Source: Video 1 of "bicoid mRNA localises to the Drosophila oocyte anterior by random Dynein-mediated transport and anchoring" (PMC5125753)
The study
The authors use live imaging, photobleaching, photo-conversion and super-resolution microscopy in Drosophila egg chambers to investigate how bcd mRNA comes to be localised in the oocyte during oogenesis.

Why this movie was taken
It is part of the basic description of bcd RNA in living stage 9 oocytes; no mutant or drug treatment is stated. The RNA is a transgene carrying the bcd 3'UTR with 11 MS2 stem-loops, made visible by the MS2 coat protein fused to GFP (bcd*GFP, shown in white/grey). Free coat protein and autofluorescence can add background. High-magnification wide-field imaging. The two panels show the same field: left, the images alone; right, the same images, with different contrast, plus coloured tracks that the authors added to RNA signals they followed. Track colours are not explained. One frame every 0.64 s; the printed clock runs from 0 to 37 s. Scale bar 5 µm. The orientation of the oocyte is not labelled in the frames.

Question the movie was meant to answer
How is the labelled bcd RNA distributed in the living stage 9 oocyte, and does it change position over seconds and, if so, how?

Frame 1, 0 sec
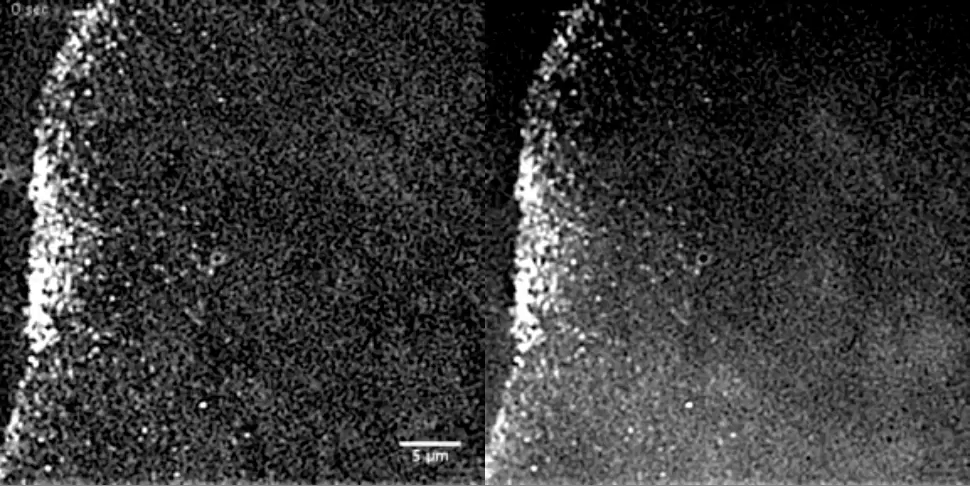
The oocyte has already gathered most of its labelled bcd RNA at one margin, where bcd*GFP packs into a dense band a few micrometres deep along a curved edge. This is probably the anterior cortex, since in other work bcd mRNA is made in the nurse cells, enters the oocyte through ring canals and accumulates anteriorly, where it later provides the source of the Bicoid gradient that patterns the head and thorax. The frame does not label the axis, so that assignment is an inference.

The RNA travels as ribonucleoprotein particles. In earlier studies, its 3'UTR recruits Staufen and other proteins, and dynein carries it along microtubules, many of which grow from the anterior and lateral cortex at stage 9. Here MS2 coat protein-GFP binds the stem-loops, so a bright punctum probably reports a particle with one or more RNAs.

The band is granular and uneven, frays into separate puncta on its inner side, and thins along the margin at both ends. Sparse puncta lie deeper in the ooplasm, some more than 10 µm from the edge, above a diffuse background that may include free coat protein. A single frame cannot tell moving particles from anchored ones; following them over seconds will test whether this pool is static, diffusing or actively transported.

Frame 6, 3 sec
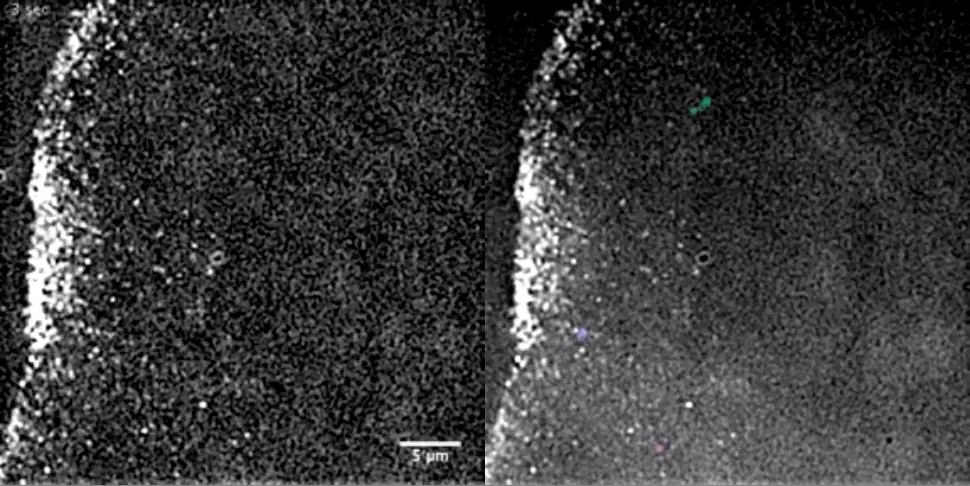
Most of the bcd*GFP is holding its place, while at least one particle in the ooplasm makes a short run. Over about 3 s the marginal band keeps its shape and density, and the brightest deep punctum and the group beside a small ring-shaped structure stay put. Free diffusion would probably have scattered such small particles visibly, so these are probably tethered, caught in the cytoskeletal mesh or part of larger, slow assemblies.

The first tracked particle lingers for roughly 2 s, then shifts towards the RNA-rich margin, about 1.3 µm overall by the authors' track. Most of that comes in the last step or two, at around 1 µm/s. A pause followed by a jump suits a particle engaging a motor on a microtubule, probably dynein, but so short and faint a track cannot exclude a linking error or local flow; the still neighbours argue against bulk streaming. A second tracked particle near the band barely moves, and a third track has only just begun.

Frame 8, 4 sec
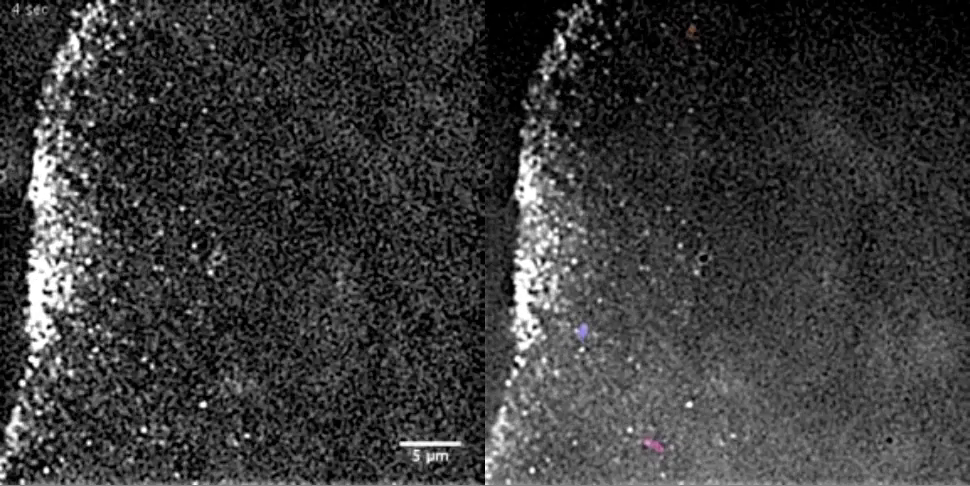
A second ooplasmic bcd*GFP particle now appears to make a short run towards the RNA-rich margin. The third track, which had only just begun, starts with a small step and then covers about 0.85 µm in the latest 0.64 s, so roughly 1.3 µm/s. Speed and direction resemble the first particle's jump and fit dynein-driven transport, although the microtubules are not labelled and two brief runs cannot establish a net bias towards the margin.

The run is local: the brightest deep punctum nearby keeps its place, so general ooplasmic flow is an unlikely cause. The tracked particle beside the band shifts by about a micrometre at most, mainly along the margin, which could be jiggling within a mesh or a slow, constrained movement.

The first particle's track has ended, but the particle has not gone: a punctum of ordinary brightness sits where its jump finished and has held that spot for the last two frames. The run therefore ended in a pause out in the ooplasm, well short of the band, as if the motor let go and the particle was caught again or stalled. The marginal band remains in place, consistent with a largely retained pool.

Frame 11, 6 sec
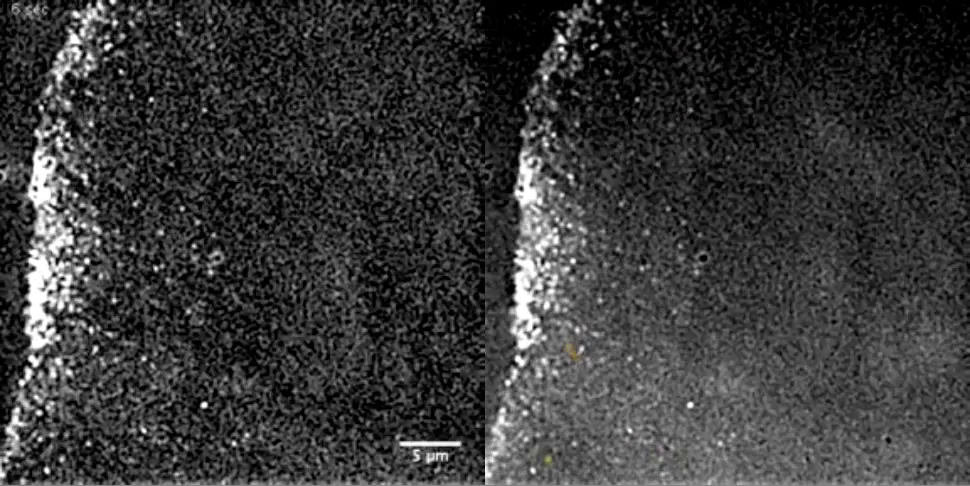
Brief, short-range movements continue among a few bcd*GFP particles while the bulk of the RNA stays put, and not all of them head for the RNA-rich margin. A newly followed particle just inside the band shifts about 1 µm obliquely towards the margin in a little over a second, at a speed still compatible with dynein. A deeper particle, whose track had already begun in the last frame, moves roughly 1 µm by the authors' track, mainly parallel to the margin and not towards it. Such mixed headings would suit motors on a microtubule network of mixed orientation with at most a weak bias, though constrained diffusion could also produce steps this small.

The margin-directed run seen earlier gains little before its track ends, and another newly marked particle hardly moves. The brightest deep punctum and the dense band hold their positions, so most RNA still appears retained, although particle exchange inside the crowded band could go unseen.

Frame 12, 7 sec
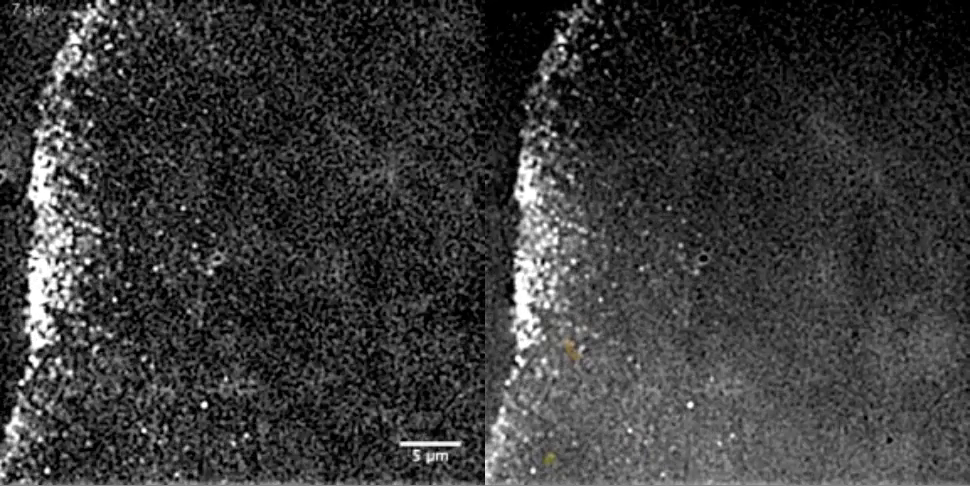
One bcd*GFP particle keeps running just inside the band while most of the ooplasmic RNA stays confined. The particle there, at rest until about 6 s, adds roughly another half micrometre on its oblique heading towards the margin, so it has covered about 1.5 µm in 1.3 s. At just over 1 µm/s on one heading, motor transport along a microtubule is a better explanation than the constrained diffusion left open before, though its signal is faint.

A second particle, which had held one spot near the band for about 5 s, now takes a first step of about 0.4 µm, obliquely away from the margin, and dims. That could be jiggling or the start of a run.

Elsewhere the puncta around the ring-shaped structure and the brightest deep punctum keep their positions to within roughly 0.1-0.2 µm. A freely diffusing particle with a coefficient of even 0.1 µm²/s would typically move about half a micrometre in 0.64 s, so these are probably held by the cytoskeletal mesh or bound to something large. The fixed spacing also argues against ooplasmic streaming here, and the marginal band keeps its overall shape, consistent with retention.

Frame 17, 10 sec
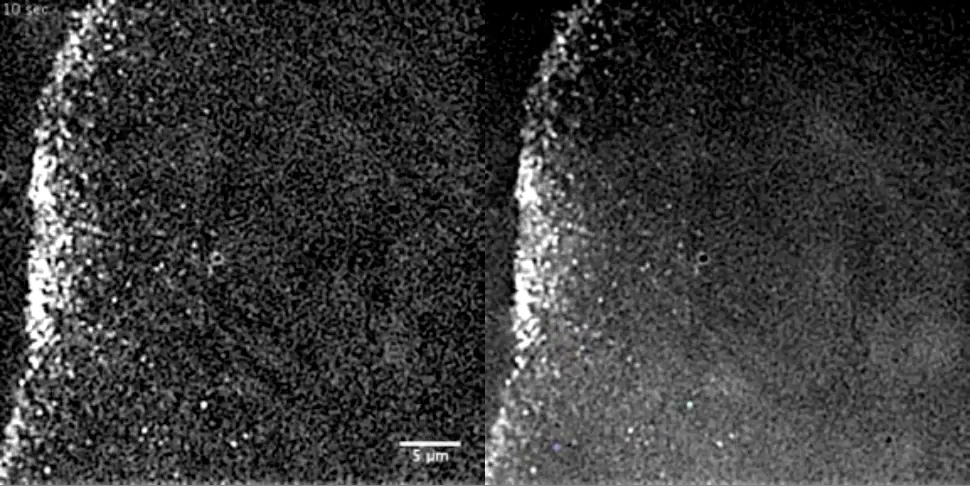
The bcd*GFP pool stays largely locked in place for another 3 s, but one faint particle drifts steadily away from the RNA-rich margin. The particle that had just taken its first step continues on the same heading, partly inward and partly along the margin, so it has gone about 1.2 µm from its old resting place in roughly 2.5 s, near 0.5 µm/s. Several small steps in one direction suit slow or interrupted motor transport, with kinesin or dynein on an oppositely oriented microtubule both possible; the signal then becomes too faint to follow. A newly tracked punctum appears in the latest frame almost exactly where it was last seen, so it may be the same particle, paused and back in focus.

The marginal band keeps its outline. The puncta beside the ring-shaped structure hold their spacing, and the brightest deep punctum, which the authors now begin to track, has shifted by only about 0.1 µm. Ten seconds at nearly one spot strengthens the case for tethering or trapping of these particles, although a docked particle could still be picked up by a motor later.

On the inner side of the band, a short row of bcd*GFP puncta, roughly 2 µm long and pointing into the ooplasm, has stood at the same site since the start. It is therefore not one fast particle smeared by the exposure. Several particles held along a microtubule or other filament would be one guess, but chance alignment is possible.

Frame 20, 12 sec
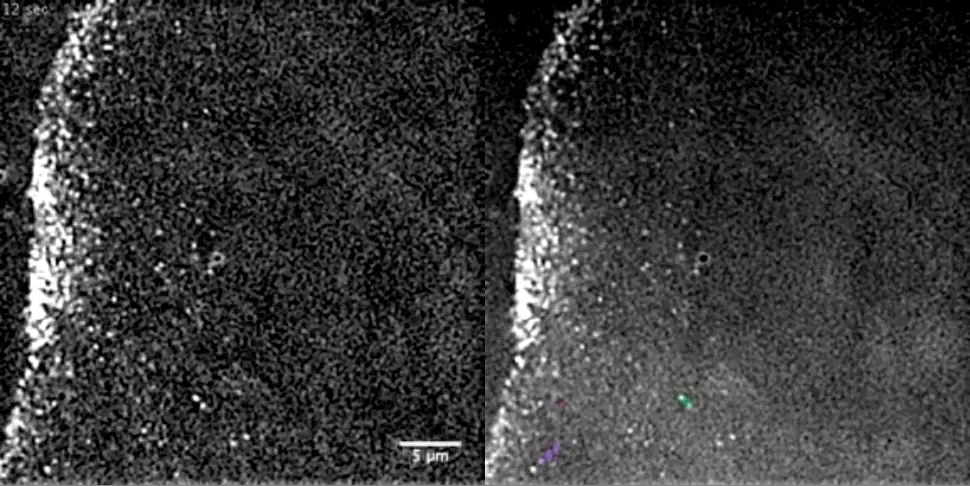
The brightest deep bcd*GFP punctum, held at nearly one spot for about 10 s, now changes. It first elongates and then resolves into two spots roughly 0.9 µm apart, one within 0.2 µm of the old site and the other displaced obliquely towards the RNA-rich margin. The punctum therefore probably held at least two particles too close to resolve, and one may have been pulled away by a motor. A single assembly splitting, or a second particle entering focus, would look similar. Its long pause was thus not permanent anchoring of all the RNA there.

Nearer the margin, the newly tracked particle moves about 1.9 µm obliquely towards it over roughly 1.9 s, about 1 µm/s on average and still advancing in the last step. Its path leads back over the line of the particle that had drifted outward between 6 and 9 s, passing that particle's old resting place. If the two are one particle, it reversed after a pause, as a cargo might by switching motors or microtubules; it is too faint to be sure. The speed and heading fit dynein-driven transport.

The puncta beside the ring-shaped structure stay fixed, arguing against streaming, and the marginal band persists. The short row on its inner side also holds its place.

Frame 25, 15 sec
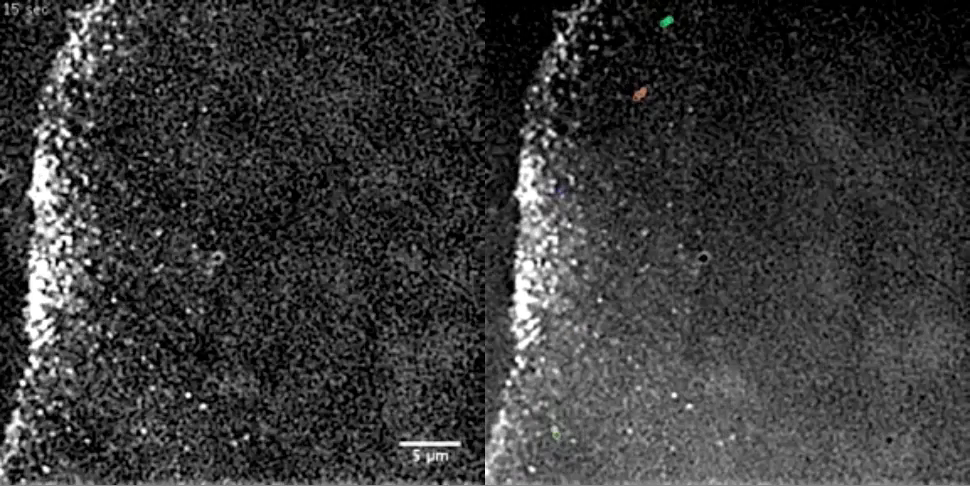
The two bcd*GFP particles that separated from one spot now behave differently, which supports a motor pulling one away from a held partner. The stationary particle stays at its site while the other moves obliquely towards the RNA-rich margin, widening the gap from about 0.9 to 2.0 µm in roughly 1.3 s (about 0.9 µm/s). It then turns back at once, losing about 0.4 µm over the next 1.9 s in steps that shrink. Steady motion in one direction fits dynein walking, and the decelerating return would suit release of the motor and elastic recoil, or a brief pull by an opposing motor. This makes a second particle merely coming into focus less likely.

Two particles nearer the margin also advance. One covers roughly 1.4 µm towards it in about 1.9 s, ending close to a punctum that was already there, and is then lost. The other's track takes a last step of nearly 1 µm and ends on a bright punctum that has sat at the band's edge since the start. It may have joined that resident particle, or the track may have jumped to it, so the final micrometre of this 3 µm path is uncertain.

Newly tracked particles elsewhere shift less than about 1 µm. The band and the group beside the ring stay put, so these runs are individual, not flow.

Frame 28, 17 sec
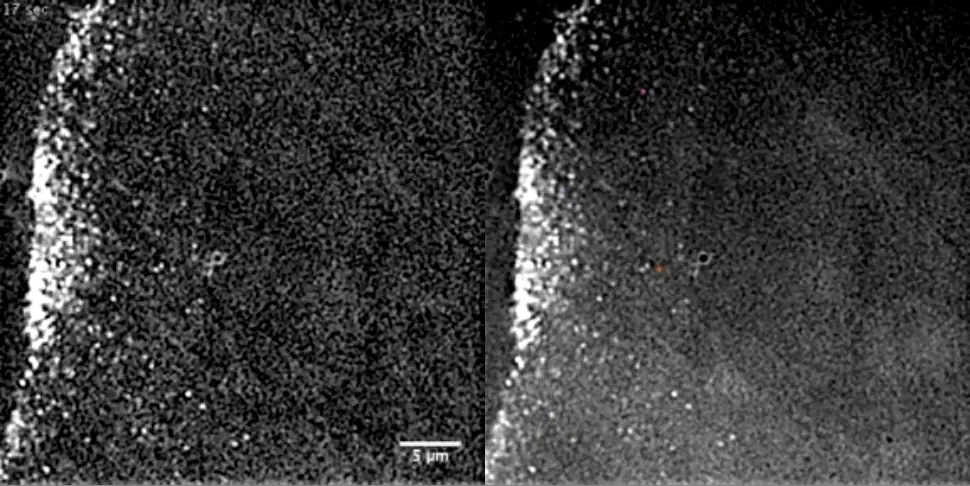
The particle pulled from its partner has been recaptured in the ooplasm: after its run and partial return, it holds about 1.6 µm away for roughly 2 s, as still as the particle it left. An opposing motor has therefore not carried it on, which fits release from a microtubule followed by trapping or tethering, although a stalled motor would look the same.

Two other bcd*GFP particles leave their pauses and each cover roughly 1-1.5 µm in about 1.3 s, around 1 µm/s. One, just inside the inner fringe of the RNA-rich margin, moves mainly along it. It comes to rest where a dim punctum already sat, and that spot is now distinctly brighter and still there after the track ends, so the particle has probably been retained beside or on the resident one. The other, deeper, heads roughly parallel to the nearby curved margin and does not approach it; it fades and is lost at the end of its run. These runs balance the margin-directed ones seen just before and support mixed microtubule headings, with any net bias still unproven.

The puncta beside the ring and the marginal band hold their places, and the newest tracks are too short to interpret.

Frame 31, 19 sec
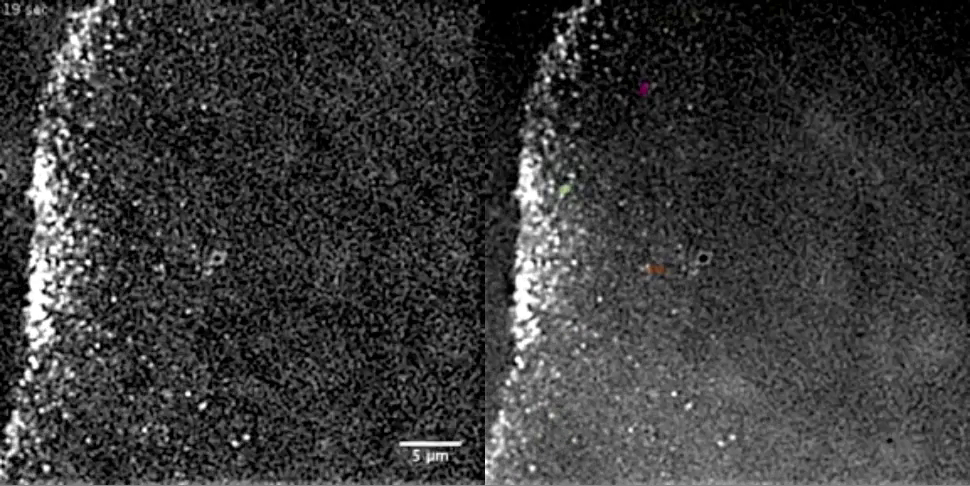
One bcd*GFP particle between the ring-shaped structure and the band creeps straight towards the RNA-rich margin, while the other tracked particles mostly jiggle. It covers about 1 µm in 2 s, near 0.5 µm/s, in successive small steps on one line by the authors' track, and comes up beside a pair of stationary puncta. Such a straight path suits slow or halting dynein transport better than wandering in a cage, though the particle dims as it goes and its last position is uncertain. The deeper tracked particle fills only a small patch, so it looks confined. A newly followed particle on the inner side of the band has moved too little to assign a direction.

The particle pulled from its partner still holds about 1.6 µm away, extending its pause to roughly 4 s and strengthening the case for retention. The partner left behind looks slightly elongated again in the last frames. It may still contain more than one unresolved particle, but no separation is visible yet and noise could produce that shape.

The ring dims briefly and recovers, perhaps through a small focus shift, so fading puncta need not have moved away. The marginal band stays in place, again consistent with a largely retained pool.

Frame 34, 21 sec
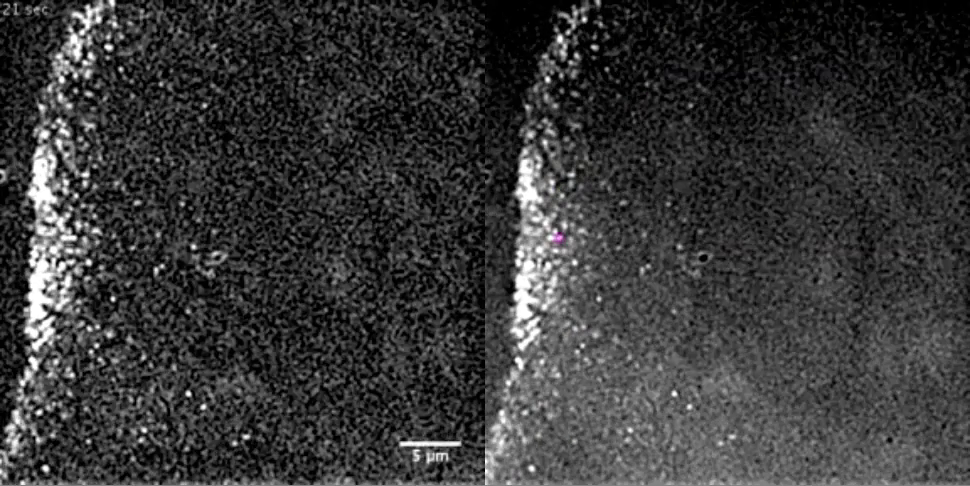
The bcd*GFP system is in a quiet phase: over about 2 s no particle makes a convincing run, and the marginal band keeps its outline and density. Motor engagement therefore seems rare and brief for any one particle, with retention the usual state.

The particle pulled from its partner still sits about 1.6 µm away, after roughly 6 s, which makes a momentary motor pause less likely and trapping or tethering more so. The partner's elongated shape has become rounder without releasing a second particle, so the elongation hinted at earlier was probably noise, or two particles still too close to resolve.

The three earlier tracks end without adding a clear run. Other puncta remain near the ring, so the end of a track there does not show that RNA departed. A newly followed particle in the band's inner part has hardly moved so far.

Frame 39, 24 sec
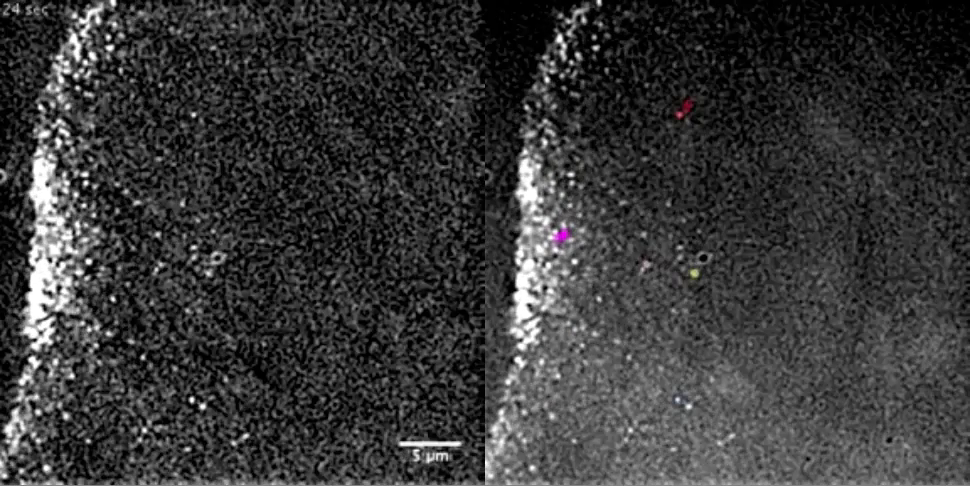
Two long-rested bcd*GFP particles become mobile again, so retention in the ooplasm is reversible. The one that had left its partner goes back: after 6-7 s at rest it returns roughly 0.6 µm towards the stationary partner in about 1.3 s, narrowing the gap from about 1.6 to 1.0 µm, then halts for another 1.3 s. The partner keeps its place, so local flow is unlikely. The long delay makes simple elastic recoil from the first run less likely. An opposing motor such as kinesin, dynein on a differently oriented microtubule, or a late-relaxing tether could each explain the return.

The second is probably the very first particle followed in this oocyte. After its jump at about 3 s, a punctum stayed at its stopping point for nearly 19 s, shifting only about half a micrometre. It now covers about 1.2 µm in 1.3 s, speeding up to about 1.1 µm/s, obliquely towards the RNA-rich margin and close to its earlier heading. Two runs with a long hold between them fit a cargo that is repeatedly caught and picked up by a motor, probably dynein.

The tracked particle inside the band only jiggles within about 1 µm, and the band and the group near the ring stay put.

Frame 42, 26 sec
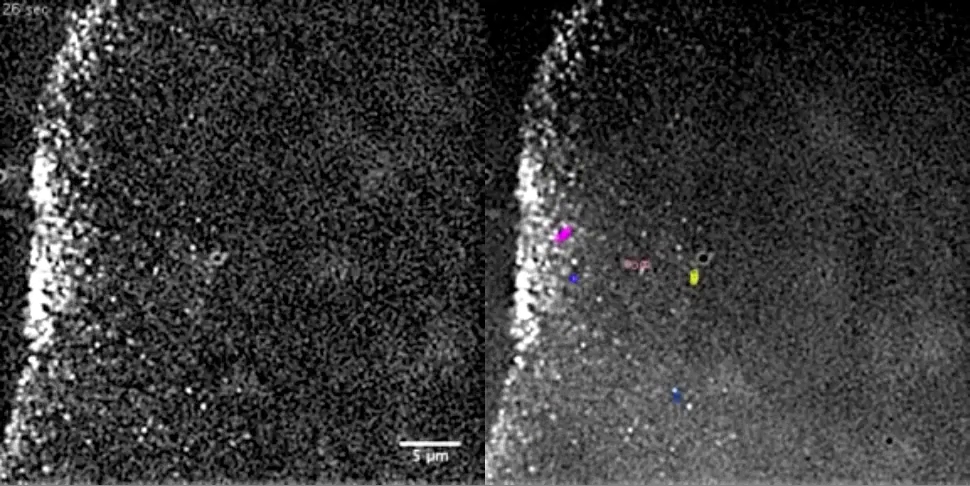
The particle that had gone back towards its partner now sets off again, so it has reversed direction more than once. Over about 2 s the gap widens from roughly 1.1 to 1.9 µm, in uneven steps, with the largest (about 0.7 µm/s) coming last. The partner stays fixed, arguing against local flow. This outing runs mainly along the margin, only slightly towards it. A relaxing tether alone explains renewed separation poorly. Repeated motor engagement is more likely, by dynein on differently oriented microtubules or by opposing motors, though constrained diffusion could add to the smaller steps.

Beside the ring-shaped structure, a bcd*GFP particle that had kept still there leaves the group. It moves about 0.7 µm in 2 s, in successive steps on one heading parallel to the margin, while the ring and the other puncta keep their places. So membership of that group is not permanent, and a slow motor-driven departure is likely.

Between the band and the ring, one member of a pair of puncta disappears from its site and a faint punctum appears on the side nearer the RNA-rich margin, then advances, about 1.5 µm in all by the authors' track. One particle probably left its neighbour, though the signal is faint and mislinking is possible. Particles inside the band shift about 1 µm or less, and the marginal pool remains retained.

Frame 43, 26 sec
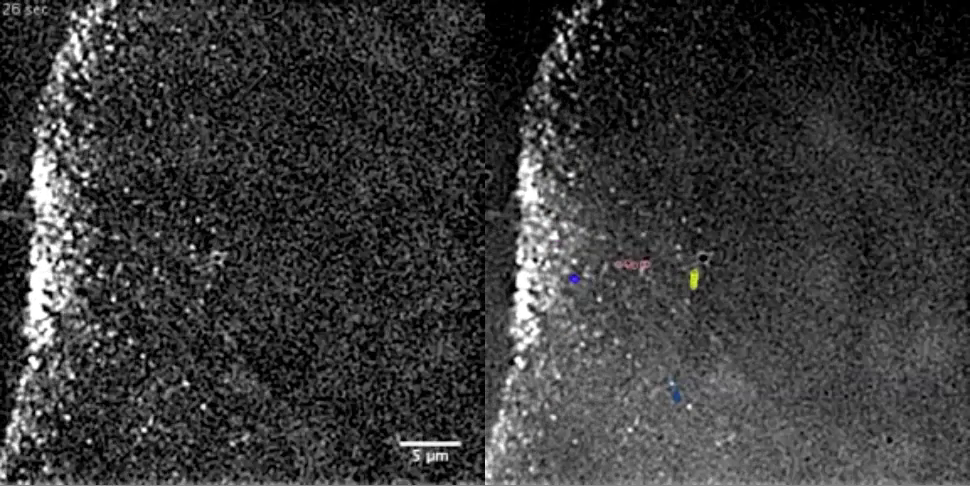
Two bcd*GFP particles clearly extend their runs in the same 0.64 s, showing that a particle can keep moving for several steps and not just make single jumps. The particle that had left its partner moves a further 0.65 µm in the direction of its last step, mainly along the margin and slightly towards it. At roughly 1 µm/s this is faster than the step before, and the gap of about 2.5 µm is the widest yet. The partner has not moved. Consecutive, quickening steps on one heading favour a motor on a microtubule over constrained diffusion or a slack tether.

The particle that left the group beside the ring adds about 0.4 µm on its own steady heading parallel to the margin, now about 1.1 µm from where it started. The ring itself and its other puncta stay in place, so this is not a shift of the whole structure.

Between the ring and the band, the third particle's track lengthens by about 0.7 µm straight towards the RNA-rich margin, but its punctum is now hardly above the background, so this last step is less certain. These different directions again suit microtubules of mixed orientation. The track in the band's inner part ends, its particle's fate unknown, and the marginal pool stays in place.

